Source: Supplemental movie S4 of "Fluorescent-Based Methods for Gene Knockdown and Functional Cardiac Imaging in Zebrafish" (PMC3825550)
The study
The authors inject zebrafish embryos with a morpholino (MO) against the cardiac troponin T gene tnnt2a, together with a control MO carrying the red fluorophore lissamine. The lissamine fluorescence intensity (FI) of each living embryo is used as an estimate of how much MO it received. They also develop imaging methods to measure heart function.

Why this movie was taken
It is one of a set of heart movies of embryos with low, intermediate or high FI, with control-MO embryos for comparison. This embryo was injected at the 1-4-cell stage with 20 µM tnnt2a-MO1, which targets splicing of exon 3, and belongs to the low-FI class. It is filmed at about 60 h post-fertilization. The study uses poorly pigmented nacre fish. Single greyscale bright-field view on an inverted microscope, focused on the pericardial area; no fluorescent marker is shown. No clock or scale bar is printed, and the frame interval of this file is not stated.

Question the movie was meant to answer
What do the shape and movement of the heart look like in a tnnt2a-MO1 embryo with low FI?

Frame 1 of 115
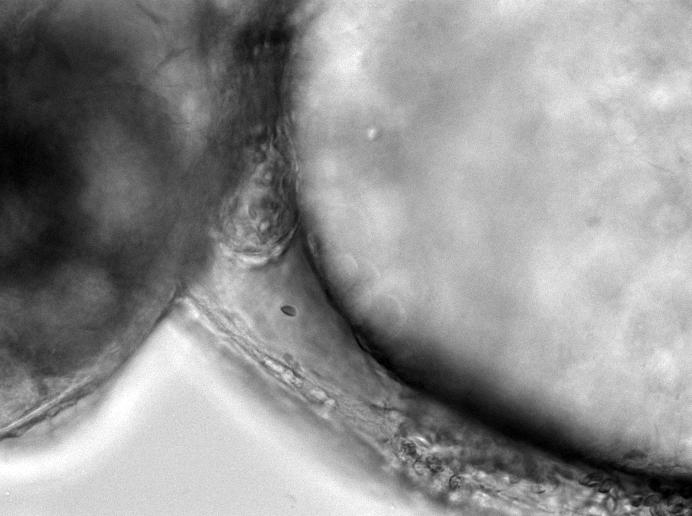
The pericardial region of a zebrafish embryo lies in the wedge between the dark head and the large yolk. The heart is the compact, textured mass at the top of this wedge, with a smooth rounded lower margin facing the clear space. In a normal embryo at this age, venous blood arriving over the yolk enters the atrium, passes to the ventricle and leaves through the outflow tract. Each beat needs calcium to act through troponin on tropomyosin, freeing actin for myosin. Cardiac troponin T, encoded by tnnt2a, ties the troponin complex to that filament; in silent heart mutants its loss disrupts sarcomeres and abolishes the beat. The morpholino blocks correct exon 3 splicing, and the low lissamine signal suggests that this embryo received little of it, so enough troponin T may remain for contraction.

The heart sits close against the yolk, and its chambers cannot be separated confidently. The fluid space below it is open, but one frame without a control does not establish oedema. A lone oval body there resembles an erythrocyte, and more such cells, probably blood, crowd along the yolk margin. Whether they are circulating or pooled, and whether the myocardium contracts, needs later frames.

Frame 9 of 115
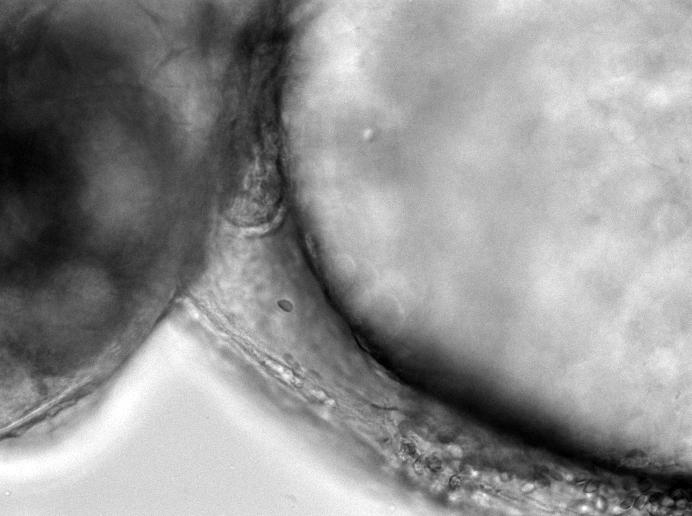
The myocardium is contracting, so enough troponin T remains in this low-signal embryo for calcium to switch on actin–myosin force. The visible part of the heart shortens and narrows: its rounded lower margin draws up toward the heart's attached end, about 70% of the way by frame 4 and fully by frames 6–8, and begins to slip back at frame 9. The wall at this tip looks thicker as the textured interior shrinks, as expected when muscle closes around a lumen and expels blood. This resembles systole with a short hold and the first hint of relaxation, although the chamber, possibly the ventricle, remains unidentified.

The nearby yolk surface moves slightly toward the shrinking heart, and the lone oval cell also drifts toward it and turns, probably carried passively as pericardial fluid and tissue fill the vacated space; it too starts back by frame 9. The blood cells farther along the yolk margin move together toward the heart through this contraction and slow to a near stop by frame 9. They are probably venous blood drawn toward the inflow end while the visible chamber empties, so they are circulating rather than pooled.

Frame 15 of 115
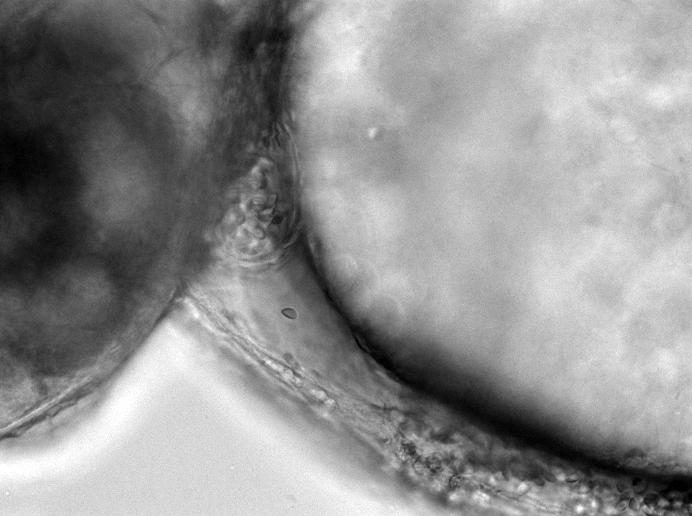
The chamber now relaxes and refills, completing the half of the beat that was missing. Its lower margin, just starting to descend at frame 9, moves most through about frame 13, then slows as the chamber approaches a full, distended state. The thick contracted wall stretches into thin, closely spaced lines, clearest on the yolk side, and many separate rounded cells, almost certainly erythrocytes, appear within the lumen. Blood is therefore entering the heart, and the granular interior seen earlier was probably largely blood packed by contraction.

In cardiac muscle generally, relaxation follows removal of calcium from the cytosol, which lets troponin–tropomyosin cover actin again while inflowing blood stretches the wall. The remaining troponin T here evidently supports this switching.

The swelling heart pushes the adjacent yolk surface back. The oval cell drifts away until about frame 12, then turns back toward the heart although the tip is still descending, so the fluid answers to more than this tip, perhaps to the yolk giving way or to a hidden chamber. Blood along the yolk margin slips briefly away from the heart as refilling starts, around frames 10–11, and then advances again; an atrium contracting into the relaxing chamber could cause such a short venous reflux, though none is visible. Inflow and outflow ends remain unresolved, so the chamber's identity is still open.

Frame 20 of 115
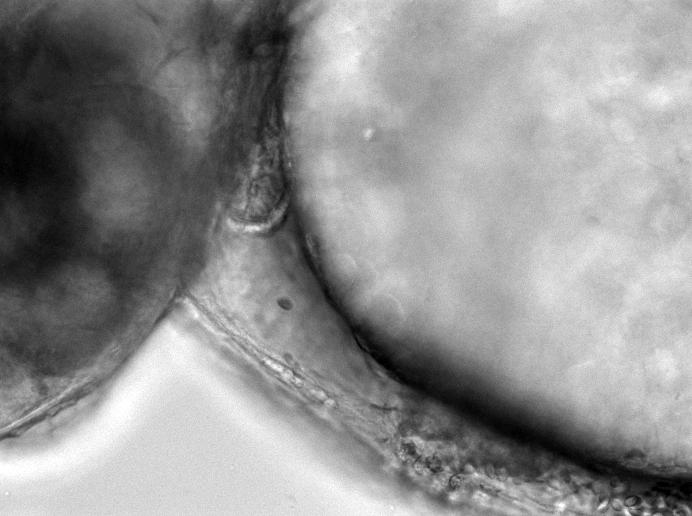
The same chamber contracts again, so this low-signal embryo has a repeating beat rather than a single twitch. Filling ends around frame 16, when the erythrocytes are well separated and extend into the chamber's narrow upper end. The myocardium then shortens and narrows from frame 17 and has almost stopped by frame 20. The first contraction was already under way at frame 1, so the interval is about 16–17 frames, but without a frame interval that gives no heart rate.

As the muscle closes, distinct erythrocytes largely disappear from the lumen and the stretched wall gathers into a thick crescent at the tip. Blood is therefore probably ejected toward the hidden upper end, though no single cell can be followed out. The emptying looks abrupt between frames 18 and 19 only because about two frames are missing there: the heart, the oval cell and the yolk margin all jump together by a distance that took about three frames in the first contraction. The apparent speed therefore says nothing about how synchronously the wall is activated.

The yolk surface and lone oval cell again move toward the shrinking heart, supporting passive coupling.

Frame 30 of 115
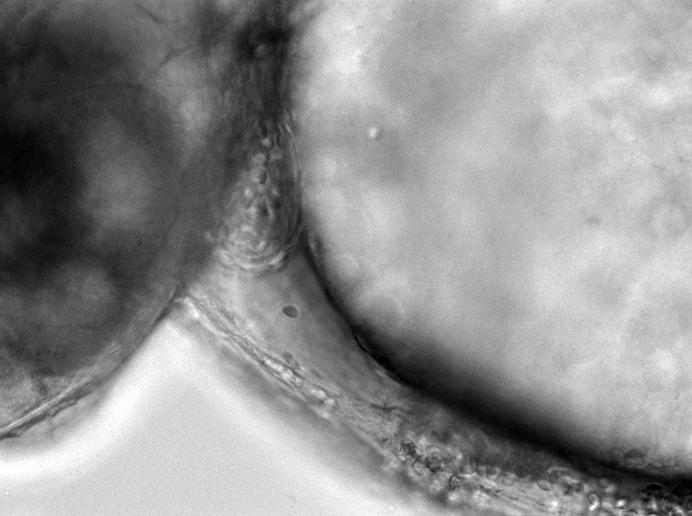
The chamber holds its contraction through about frame 22, then relaxes and refills a second time, so contraction and relaxation now alternate in a similar sequence. The lower margin barely moves until frame 23, descends fastest between frames 23 and 27, and slows by frame 30. Refilling starts 14 recorded frames after the last refill began, or about 16 once the short break in the record before frame 19 is counted, which suggests a fairly regular rhythm, still without a rate in time.

The tip rounds out first, while the upper end stays narrow at frame 25; by frames 27–28 separate erythrocytes form a column reaching into that end. Blood probably enters from there, but cells coming into focus as the heart moves could look similar. The thick wall again spreads into fine lines, as relaxed, compliant myocardium stretches under inflow.

The oval cell drifts away early and has turned back by about frame 27, just as the yolk surface yields, mainly after frame 25, when the upper chamber widens against it. Blood along the yolk again slips briefly away from the heart as relaxation starts and then resumes its advance. Sufficient troponin T therefore supports repeated release as well as force, although normal strength cannot be judged without controls.

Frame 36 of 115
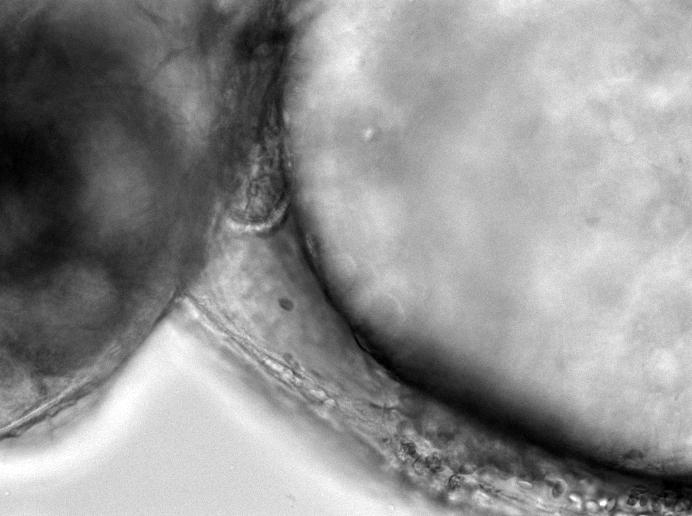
The chamber begins a third contraction, with onset at about frames 30–31, 14–15 recorded frames after the last and about 16 with the short break in the record before frame 19 counted, so its calcium-driven activation is recurring at a steady rhythm. The myocardium first narrows the upper chamber and gathers its stretched yolk-side lines into a thicker band at the tip, while the lower margin hardly moves. That margin then rises from about frame 32 and has covered more than nine-tenths of its usual travel by frame 36, so emptying is nearly complete. Shortening here takes about as many frames as refilling.

The erythrocyte column appears streaked at frame 31, then individual cells become hard to separate as the lumen shrinks. Blood is probably being driven toward the hidden upper end, although crowding or a focus shift could add to this and no exit is traceable. The yolk surface and oval cell again follow the shrinking heart. Blood along the yolk runs toward the heart fastest just as this contraction starts, as expected if a hidden atrium fills while the visible chamber empties. The remaining troponin T thus sustains repeated activation, but whether this force is normal remains unknown.

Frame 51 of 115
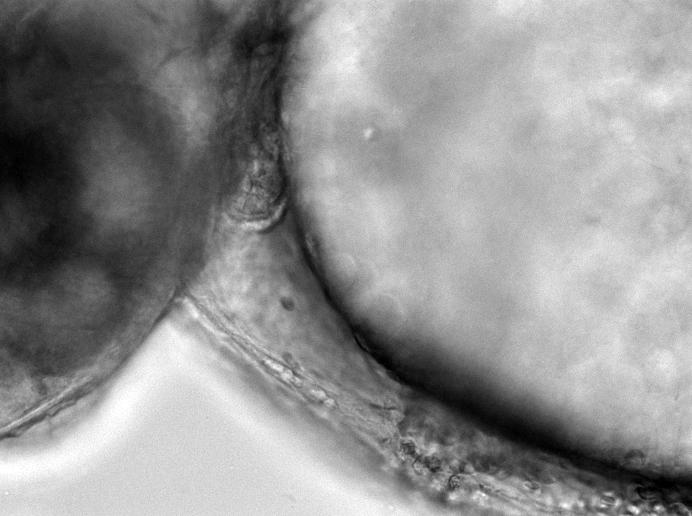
The chamber completes another relaxation and refilling and then contracts for the fourth time, about 16 frames after the last onset and without a skipped beat, so activation in this low-signal embryo stays regular. The myocardium holds its shortest length until about frame 39, relaxes as blood enters, and by frame 46 contains distinct erythrocytes up to its narrow upper end. The thin outer wall on the yolk side then stands clear of the blood column, perhaps because cardiac jelly lies between myocardium and endocardium.

By frame 49 the myocardium has narrowed the upper chamber and the erythrocytes blur together, while the tip has risen about a third of its way. It is fully contracted at frame 50. This is not a sudden late shortening: about three frames are missing between 49 and 50, where the heart, the oval cell and the blood along the yolk all jump at once. The emptying itself therefore went largely unrecorded and gives no contraction speed.

The oval cell returns almost to its place in the previous contraction, confirming that it is rocked by the heart. Blood along the yolk behaves differently: it slips back around frames 39–41 as the chamber relaxes, then runs on toward the heart, gaining ground with each beat.

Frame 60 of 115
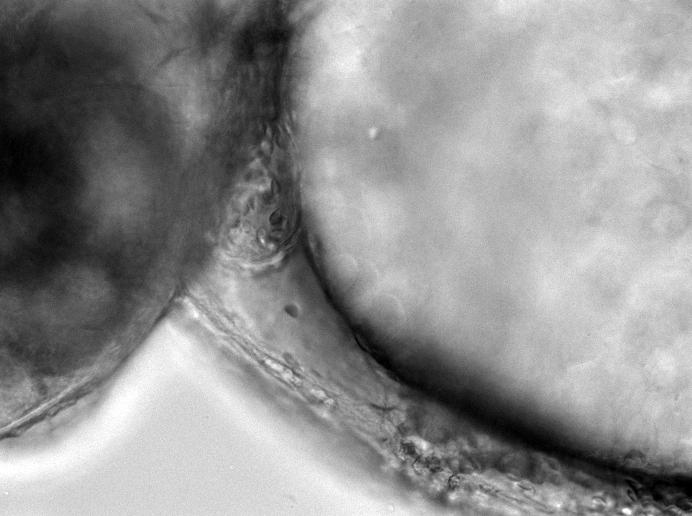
The chamber relaxes and refills for the fourth time, completing another cycle, so this low-signal embryo still has enough troponin T for the myocardium to let go as well as pull. The tip is already descending by frame 53, so the contracted hold is brief. The wall moves fastest to about frame 57, then almost stops as the filled chamber reaches its limit.

Erythrocytes become distinct as the thick wall spreads. At frame 57 they form a row along the yolk side of the lumen, from the narrow upper end to near the tip, which fits blood entering from above. A clear gap again separates this row from the outer wall, supporting the suggestion of cardiac jelly.

The oval cell moves away until about frames 55–57, then edges back while the tip is still low. Fluid is probably also being displaced by heart wall other than this tip, perhaps a hidden chamber emptying. At frame 60 the upper blood column looks less distinct, possibly the onset of the next contraction.

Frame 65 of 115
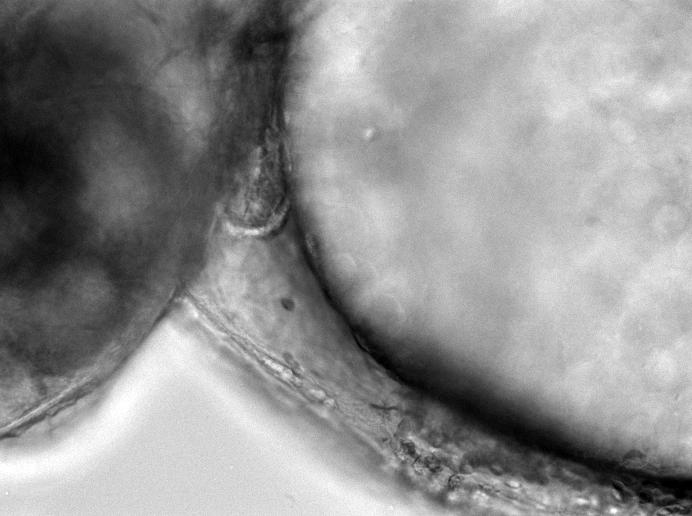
The chamber makes its fifth contraction, confirming the onset I suspected at frame 60. It comes 14 recorded frames after the last onset, close to 17 with the frames missing before frame 50 counted, so excitation still reaches this myocardium regularly and enough troponin T remains to convert it into shortening. The tip barely moves at frame 61, rises steadily from frame 62 to 64, then slows by frame 65 as the chamber narrows and its stretched wall gathers into a thick crescent. In heart muscle generally, calcium binding to the troponin complex frees actin for myosin, and shortening slows as the wall nears its shortest length.

Erythrocytes, distinct at frame 61, become crowded at frame 62, but at frame 63 several line up along the lumen toward the narrow upper end. This supports ejection that way, although no cell is seen leaving. Meanwhile blood along the yolk runs toward the heart at its fastest around frame 61 and keeps coming, probably filling a hidden atrium while this chamber empties. If blood both enters and leaves at the upper end, the free, thick-walled tip is probably a ventricular apex, with inlet and outlet at the hidden base.

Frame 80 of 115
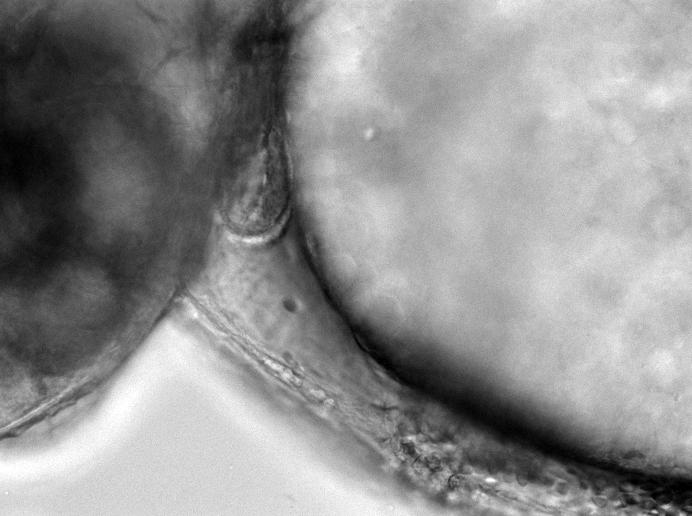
The chamber finishes its fifth emptying, refills and begins a sixth contraction by about frame 77, a little over 16 frames after the fifth began, so the remaining troponin T still supports both activation and release. The myocardium shortens a little beyond frame 65, relaxes slightly by frame 70, then lengthens mostly by frame 73. Separate erythrocytes spread from the narrow upper end almost to the tip by frame 75.

The oval cell moves away until about frame 72, then turns back while the tip is still low and the chamber full, as in the previous cycle. Another part of the heart may be shrinking, but the yolk surface gives way at the same time, and fluid moving into that space could turn the cell too.

Blood along the yolk slips away from the heart at frames 69–70, just as the chamber starts to relax, then advances again and is fastest around frames 77–78 as the next contraction begins. A hidden atrium that contracts as this chamber refills and fills as it empties would explain that alternation, which supports calling the visible chamber the ventricle, though no atrium is seen.

By frame 77 the wall at the tip thickens and erythrocytes align toward the upper end; by frame 80 they merge as the lumen narrows. The tip remains lower than at frame 67, so ejection is probably unfinished.

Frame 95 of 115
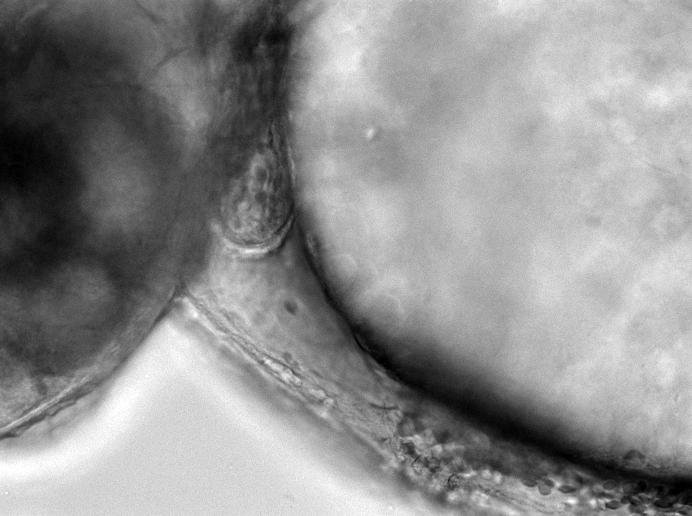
The chamber finishes its sixth emptying, refills and starts a seventh contraction by about frame 93, again about 16 frames after the last, so this low-signal embryo keeps its rhythm with enough remaining troponin T for every beat. The tip rises further from frame 80 to 83, confirming that ejection was unfinished, and holds to frame 85. The myocardium then relaxes, mostly between frames 86 and 90, and separate erythrocytes fill the lumen from the narrow upper end almost to the tip. By frame 95 the wall has regathered into a thick crescent and the blood is narrowing into a column.

The oval cell again runs ahead of the tip: it is farthest away by frames 88–89, with the chamber not yet full, and is turning back by frame 90 while the tip is still descending. The yolk surface beside the upper chamber yields at just this time, so displaced fluid, a hidden atrium, or both could turn it.

Blood along the yolk slips away from the heart at frames 85–87 as the chamber relaxes, then individual cells run toward the heart, fastest at about frames 92–94 as it begins to empty. That alternation fits a hidden atrium working in opposition to this chamber, further supporting its identity as the ventricle.

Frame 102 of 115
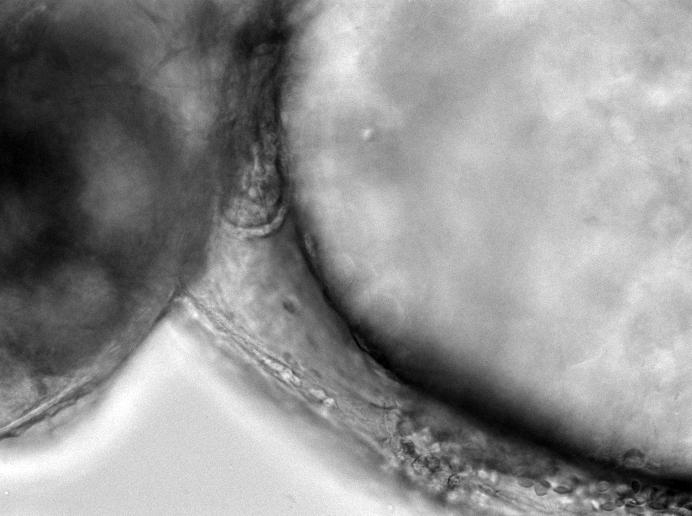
The chamber completes its seventh emptying, pauses and begins to relax again, with peak contraction about 16 frames after the last, so the remaining troponin T still supports both halves of the beat. The myocardium shortens quickly and steadily to about frame 97, is almost fully contracted by frame 99, holds through frame 101, and lets the tip descend at frame 102. In cardiac muscle generally, such a release follows calcium removal, which lets troponin–tropomyosin block actin again.

The lumen does not vanish at peak contraction. A small textured core remains inside the thick crescent, with fine dark lines rather than distinct erythrocytes. It is probably residual blood with folded inner wall, so ejection looks substantial but incomplete; embryonic zebrafish ventricles normally eject about 60–65% of their volume [PMC3751826], so this alone is not a defect.

The oval cell comes closest to the heart at frames 98–99 and is already moving away by frame 100, before the tip descends, so it does not follow this tip alone. Blood along the yolk keeps advancing toward the heart while the chamber empties, slows during the hold, and slips back at frames 101–102. A hidden atrium that filled during ejection and is now starting to contract would explain this reversal, though it is not visible.

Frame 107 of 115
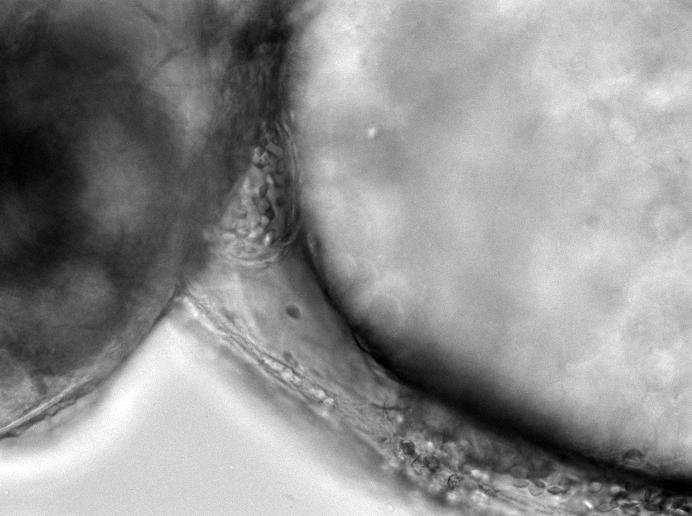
The presumed ventricle relaxes and refills for the seventh time, about 16 frames after the previous refill, so the remaining troponin T still lets the muscle release on schedule. The tip descends steadily to frame 105, slows at frame 106 and has nearly stopped by frame 107. The thick crescent meanwhile loosens into fine lines. The residual core opens out at frames 103–104 and resolves into separate erythrocytes by frame 105, which fits folded inner wall spreading as blood enters.

Blood along the yolk is still slipping away from the heart at frame 103, while the tip descends fast, and advances again from frame 104. In zebrafish embryos generally, atrial contraction drives blood forward through the atrioventricular canal [PMC3751826]; a hidden atrium contracting early in this refill would both push blood into the ventricle and send a little back into the veins.

The oval cell moves away until about frame 105, then edges back by frame 107 while the tip stays low. Over that same late period the narrow upper end widens against the yolk, the yolk surface gives way and the erythrocyte column becomes clearer. The yielding yolk could turn the cell, so this reversal does not by itself date an atrial contraction. The clear gap beside the blood column reappears, again consistent with cardiac jelly.

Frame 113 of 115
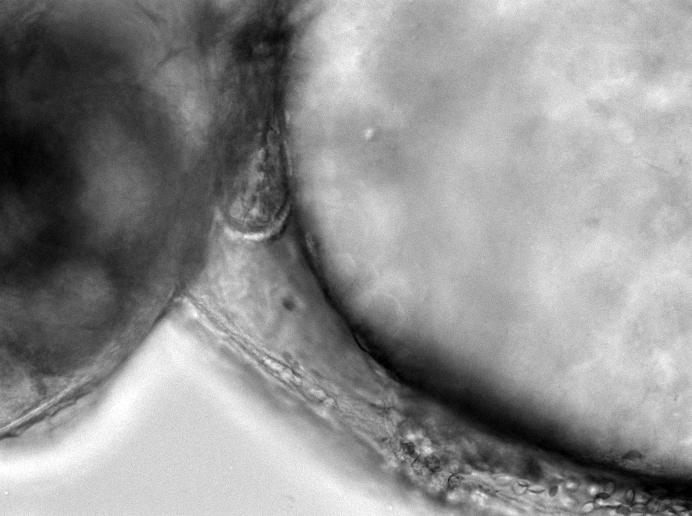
The presumed ventricle tops off its filling and then contracts for the eighth time, about 16 frames after the seventh, so this low-signal embryo keeps its rhythm, with enough troponin T left to answer each activation. The tip settles slightly further by about frame 109, while erythrocytes remain distinct up to the narrow upper end. The oval cell already edges toward the heart during this time, while the yolk surface is still giving way beside the widening upper chamber.

The myocardium then gathers its fine lines into a thick crescent by frame 110, before the tip has risen much. From frame 111 the tip climbs rapidly as the chamber narrows. The wall seems to tighten first and shorten next, as expected when cross-bridge force builds before much blood is expelled, although pressure and valves cannot be seen. Blood along the yolk runs toward the heart fastest at about frames 109–110, probably into a hidden atrium that fills as the ventricle empties. Erythrocytes in the ventricle crowd into an indistinct core, and the tip is still rising at frame 113, so ejection is probably unfinished.

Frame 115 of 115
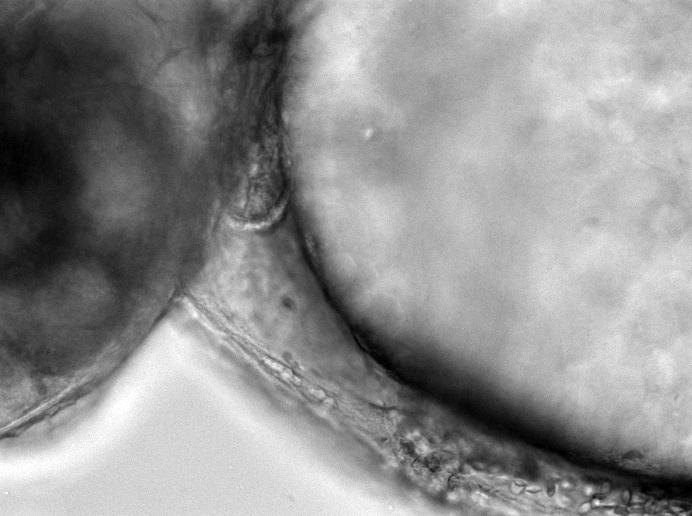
The presumed ventricle continues its eighth emptying as the movie ends. The tip rises again from frame 113 to 114 and slightly less to 115, while the chamber narrows from its head side. A rounded erythrocyte near the tip, distinct at frame 113, is no longer separable by 114. The lumen shrinks to a core crossed by fine dark lines, probably residual blood and folded inner wall. No hold or release is seen, so the end of this ejection is not recorded.

The oval cell creeps toward the heart and slows as the tip nears its highest point, which passive coupling explains. Blood along the yolk is still advancing toward the heart, more slowly than at the start of this contraction.

Overall, this low-signal embryo shows eight contractions about 16 frames apart without a skipped beat; shorter spacings early in the movie come from missing frames. Blood along the yolk gains roughly one and a half cell lengths toward the heart with each beat, so the heart supports a circulation. Enough functional troponin T therefore remains for regular contraction and release, unlike the silent heart of strong tnnt2a loss. Low morpholino dose probably explains this, but heart rate, force and output cannot be given without time calibration.

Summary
The presumed ventricle pumps rhythmically by alternating calcium-switched contraction with relaxation and refilling. Troponin T anchors the troponin complex that makes this switch possible; the movie shows the resulting motion, not the molecules. The chamber contracts eight times, the first already under way at frame 1 and the others starting near frames 16, 30, 46, 60, 76, 92 and 109. The file lacks about two frames between 18 and 19 and three between 49 and 50; allowing for these, the beat is very regular at about 16.3 frames, with no skipped beat. The abrupt emptyings at those two places are gaps in the record, not fast contractions.

In each cycle the myocardium shortens, its free tip rises and its stretched wall gathers into a thick crescent. The emptied state is held briefly (for example, frames 99–101). The wall then relaxes and spreads into fine lines, while separate erythrocytes appear within the lumen, as at frames 30 and 105. Late filling widens the narrow upper end against the yolk. Yolk and pericardial fluid move passively with the heart.

Blood cells along the yolk margin show that this beat supports circulation. They run toward the heart fastest as the ventricle starts to empty (frames 31, 61, 77, 93, 110), slip back briefly as it starts to relax (frames 10–11, 69–70, 85–87, 101–103), and gain roughly one and a half cell lengths per beat. No cell was tracked through the heart. The movie ends during the eighth emptying.

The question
The movie answers the question partly. Movement is clear: the visible chamber beats regularly, shortens strongly and refills with blood, and venous blood advances, so this low-FI embryo does not have a silent heart. Filled and contracted states are contrasted by frames 30 and 100, and a full cycle by frames 92–109.

The companion movies place it in a series. The hearts of three control-MO embryos (movies S1–S3) repeat every 12–13 frames, this one every 16, the intermediate-FI tnnt2a-MO1 heart (S5) every 20, and the high-FI heart (S6) shows no beat. If all were filmed at the same rate, which is not stated, this heart beats about a quarter to a third more slowly than controls; with one embryo per movie, that is a suggestion only.

Shape is only partly shown. The chamber is a compact, round-tipped cone between head and yolk, neither visibly collapsed nor drawn out into the stretched heart with a large pericardial space seen in S5. Its base, the atrium, the valves and the looping are hidden. The fluid space between tip and pericardial floor looks wider than in controls S1 and S2, where the filled heart nearly reaches the floor. Mild oedema is therefore possible, but the embryos lie at different angles and focal levels. Stroke volume and normality remain unknown, and low morpholino dose is only a probable explanation.

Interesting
First, the timing of a hidden atrium can be read only indirectly. Venous blood slips back at the start of ventricular refilling, which fits an atrium contracting then. The oval cell in the pericardial space turns back later, before the ventricular tip rises (from about frames 57, 73 and 90), but the yolk surface yields at that moment and could move the fluid instead. I am moderately confident in early atrial contraction and unsure about the second sign; imaging both chambers with a myocardial reporter, such as myl7:GFP, would test it.

Second, this cell resembles an erythrocyte yet is rocked rather than circulated, unlike the blood along the yolk. It may have leaked from a vessel, or be another cell type or out of the apparent plane. Confidence in its identity is low. Erythrocyte and endothelial reporters with optical sectioning would show what it is and whether it lies outside the circulation; comparing controls would show whether such cells follow knockdown or injection.

Third, a clear gap separates blood from the outer wall during filling, and a folded core remains after contraction. Cardiac jelly and a buckling endocardium could explain both, with low to moderate confidence, as optical edges may mimic a gap. In chick embryos the ventricular endocardium does collapse into regular folds at end-systole over cardiac jelly [PMC6463132]. Labelling endocardium and myocardium, with a hyaluronan sensor, would test this.

